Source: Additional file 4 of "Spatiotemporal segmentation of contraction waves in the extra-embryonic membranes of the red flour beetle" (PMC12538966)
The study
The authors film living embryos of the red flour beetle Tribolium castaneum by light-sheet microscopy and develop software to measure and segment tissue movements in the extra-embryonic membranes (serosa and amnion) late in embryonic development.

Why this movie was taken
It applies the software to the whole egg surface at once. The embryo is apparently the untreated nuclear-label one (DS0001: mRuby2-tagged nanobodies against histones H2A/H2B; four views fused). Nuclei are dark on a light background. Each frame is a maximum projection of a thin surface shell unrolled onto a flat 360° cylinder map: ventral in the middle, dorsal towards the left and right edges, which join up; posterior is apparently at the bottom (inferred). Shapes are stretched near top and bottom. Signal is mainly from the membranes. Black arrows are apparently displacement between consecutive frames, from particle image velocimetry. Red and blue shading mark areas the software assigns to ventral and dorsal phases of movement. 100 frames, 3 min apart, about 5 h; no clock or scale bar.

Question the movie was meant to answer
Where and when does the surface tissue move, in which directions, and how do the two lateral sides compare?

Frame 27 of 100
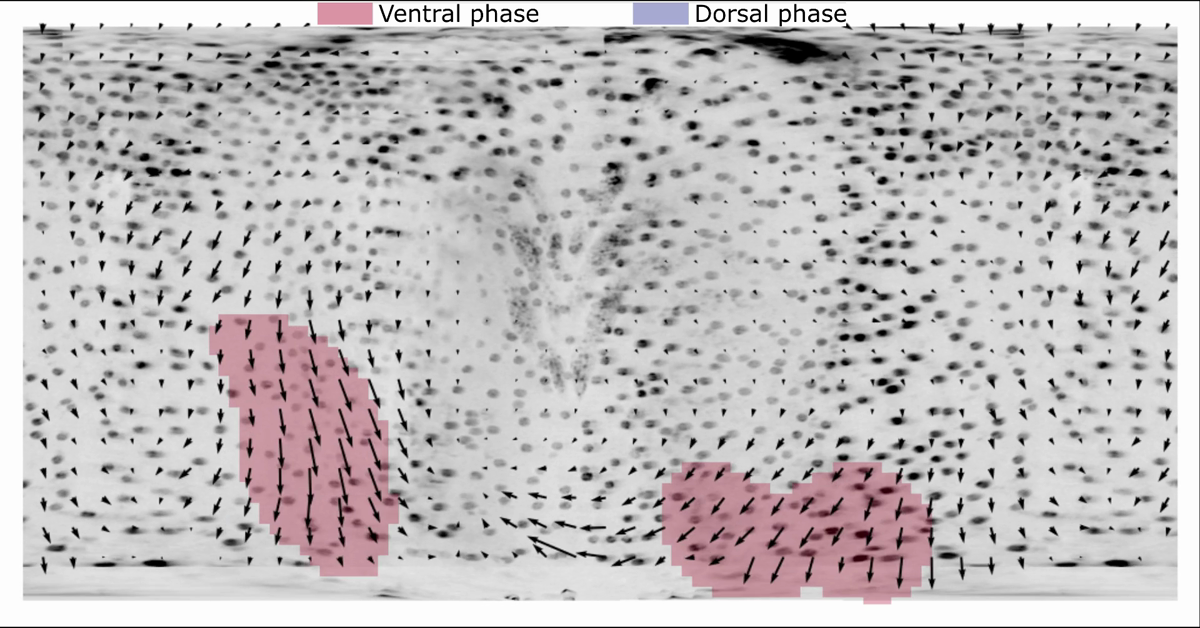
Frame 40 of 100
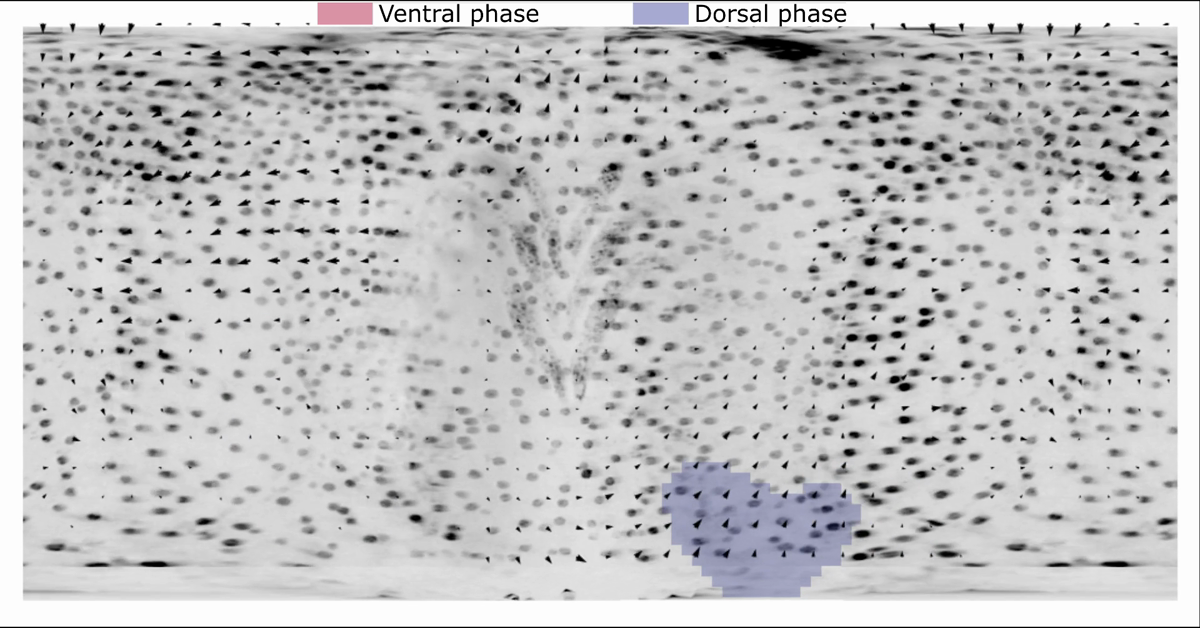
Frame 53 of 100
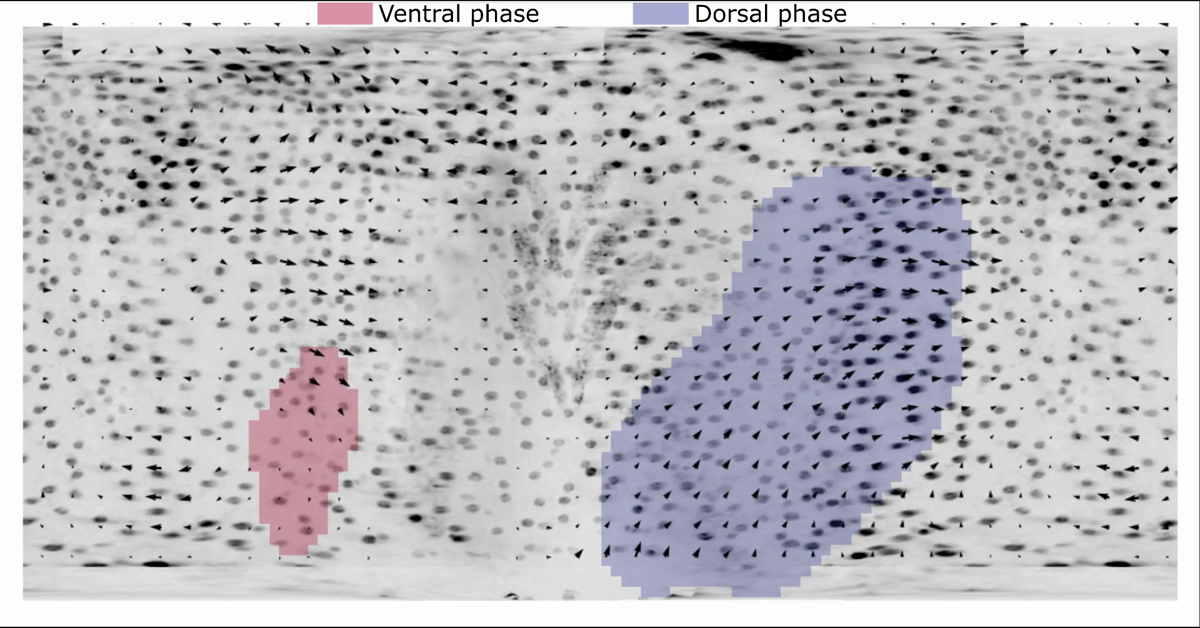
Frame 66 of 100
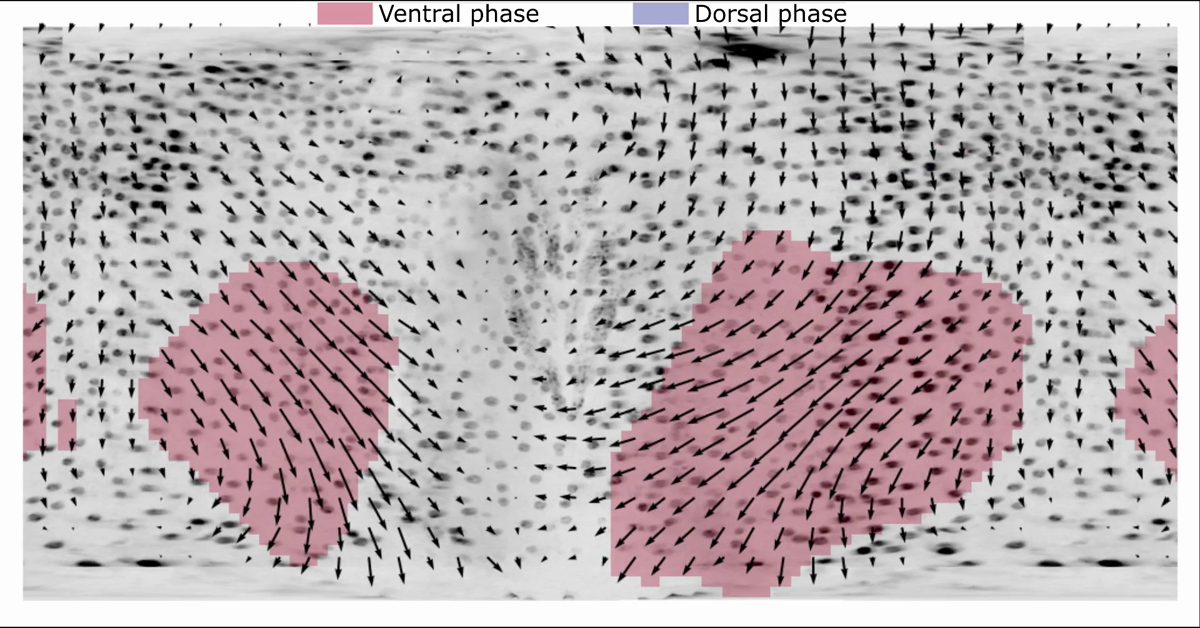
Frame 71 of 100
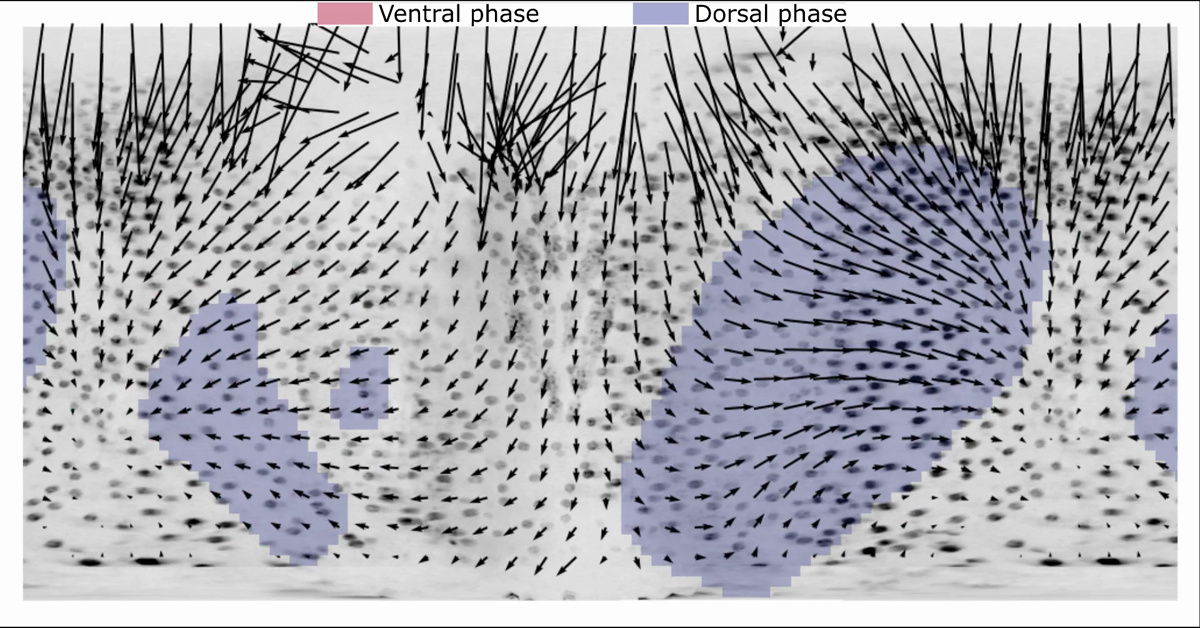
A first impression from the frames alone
The right flank always leads the pulse, while from the second pulse the left flank moves over the larger area. Frames: the right flank turns first in sampled pulses. At frame 43 only it is in ventral phase, and at 54, 57, 68 and 74 the flanks carry opposite labels with the right ahead. From frame 46 the moving area on the left is usually larger. A lag with a constant sign argues against independent contractions on each side. Inference: contraction or tension may spread from a right-biased start, or yolk flow may couple the sides. One embryo cannot show that this is a true left-right bias and not an effect of how the egg was mounted.

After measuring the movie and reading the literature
One egg flank pulses minutes before the other
In one beetle egg the membranes on the embryo's right flank reversed 5 to 10 minutes before the left at mid-trunk in four of four measurable pulses, longer than the imaging delay the authors suggest, but the only other embryo mapped mostly shows the opposite side first, so no fixed left-right bias is supported.

Late in development the membranes around this Tribolium egg pulse: tissue on each flank slides towards the belly and tail, then swings back. The first reader said the right flank always leads and that the left moves more tissue from the second pulse.

Two results count against the strong form. The labels show no lead in the first pulse, and the only other embryo mapped this way, a still figure, mostly shows the opposite side first. Whether side depends on mounting, or differs between individuals, cannot be tested here.

Within this embryo the lead is real. Labels put the right flank first in 4 of 5 pre-rupture pulses. My own flow measurement on arrow-free projections puts mid-trunk reversal on the right 1.6 to 3.5 frames (5 to 10 minutes) earlier in 4 of 4 measurable pulses, and posterior reversal 0.5 to 1.0 frame earlier in 5 of 5. The fifth mid-trunk pulse flips sign if the window reaches the next stroke. Nuclei followed individually agree in 4 of 4 pulses at mid-trunk, though not everywhere in the fifth. Left shaded area is larger in 4 of 5 pulses, and more left windows move fast, but posterior dorsolateral nuclei travel farther on the right.

The paper already reports the order, the area difference and a U-shaped path of convergence, calling image-left 'left'. It treats the lag as one frame, probably from 1.5 minutes between views. That may account for much of the posterior lag. It cannot alone produce both the mid-trunk lag and the zero lag ventrolaterally at the posterior.

Two physical readings remain. A pulse may travel round the egg, as the authors' focus suggests; or symmetric pulses may ride on a sideways roll. The roll is substantial: the antisymmetric motion is nearly as large as the symmetric and correlates with sideways movement of both midlines. Subtracting a crude estimate of roll removes the front-trunk lag and shrinks two of four mid-trunk lags, but leaves the other two and the posterior lag. I slightly favour the travelling pulse; a travelling pulse would itself drag the midlines sideways. No force, myosin or yolk flow was imaged, so cause is untested.

Figures 1-3 show single lateral views and cannot test sides. Earlier work links whole-embryo rotation to how the egg lies, which keeps mounting in play. The headline is therefore in the source paper; what is added is that, in one embryo, the delay is not merely technical, and that its direction should not be generalised.

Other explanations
1. Roll (about 35%, raised after testing): symmetric pulses plus sideways rolling of membranes, possibly of the embryo too. For: the antisymmetric part is nearly as big as the symmetric part (mid-trunk rms 1.59 v 1.73 px) and correlates with sideways motion of the dorsal midline (0.81) and of the ventral view (0.65). Subtracting the ventral sideways motion abolishes the pooled front-trunk lag (-2.27 to 0.05) and cuts mid-trunk pulses 2 and 4 to -0.36 and -0.60. Against: mid-trunk pulses 3 and 5 stay at -3.06 and -2.59, pooled mid stays -1.9, posterior becomes -1.08. The correction is crude (the ventral view mixes appendages and membrane; doubling it destroys or reverses the mid-trunk lag, r=0.43). A travelling focus would also drag both midlines sideways, so the rivals are not cleanly separable.

2. Acquisition delay (authors' view: about 1.5 min = 0.5 frame). Could account for most of the 0.5-1.0 frame posterior lag. Cannot alone give 1.6-3.5 frames at mid-trunk and 0 ventrolaterally. The dorsal projection agrees, but it comes from fused data, and the true acquisition order is not given. Sole cause about 5%.

3. Segmentation thresholds. Timing: about 3%, since arrow-free flow and nuclei agree. Area: about 35% that thresholds or dimmer right-flank nuclei contribute much.

4. Fixed right bias: about 4%. DS0002 mostly opposes it, unless that map is mirrored.

5. Independent contractions on each side: about 3%; same order in 4 of 4 measurable mid-trunk pulses, but consecutive pulses in one embryo are not independent trials.

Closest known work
PMC12538966 (source, opened): same lead, same area asymmetry, same U-shaped path. Left as new: the lag's size and location dependence in this embryo, which do not fit the stated delay; the roll component; and the note that the second embryo's order is mostly opposite to the text.

PMC4786423 (nearest other paper opened, keyword passages only): membrane rupture and withdrawal in Tribolium; whole-embryo rotation direction depends on how the egg lies. The passages read report no pre-rupture pulses or flank lag. It makes roll and mounting serious rivals.

PMC3828757, PMC11274815, PMC7645651, PMC6231767: search openings only, not opened; no flank-phase lag mentioned there. Six searches gave no other report, within the openly licensed collection only.

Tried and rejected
Main-movie flow was not used because drawn arrows contaminate pixels. Repeated frames occur only at the file starts; the two duplicates were dropped from Additional file 1. Pre-pulse jitter is synchronous between flanks (-0.06, r=0.81), which checks registration, not acquisition order. My earlier statement that the ventral view shows only a small sideways shift was too weak: its rms is 0.68 px and it correlates with roll at 0.65. The first pulse-5 window (70-80) gave the opposite sign and is reported, not discarded. Roll subtraction at x2 gave unstable results. A check returned nothing and was rerun as a check. Tests that could not be run: several embryos at known rotations, known view order, faster imaging, myosin and yolk imaging.

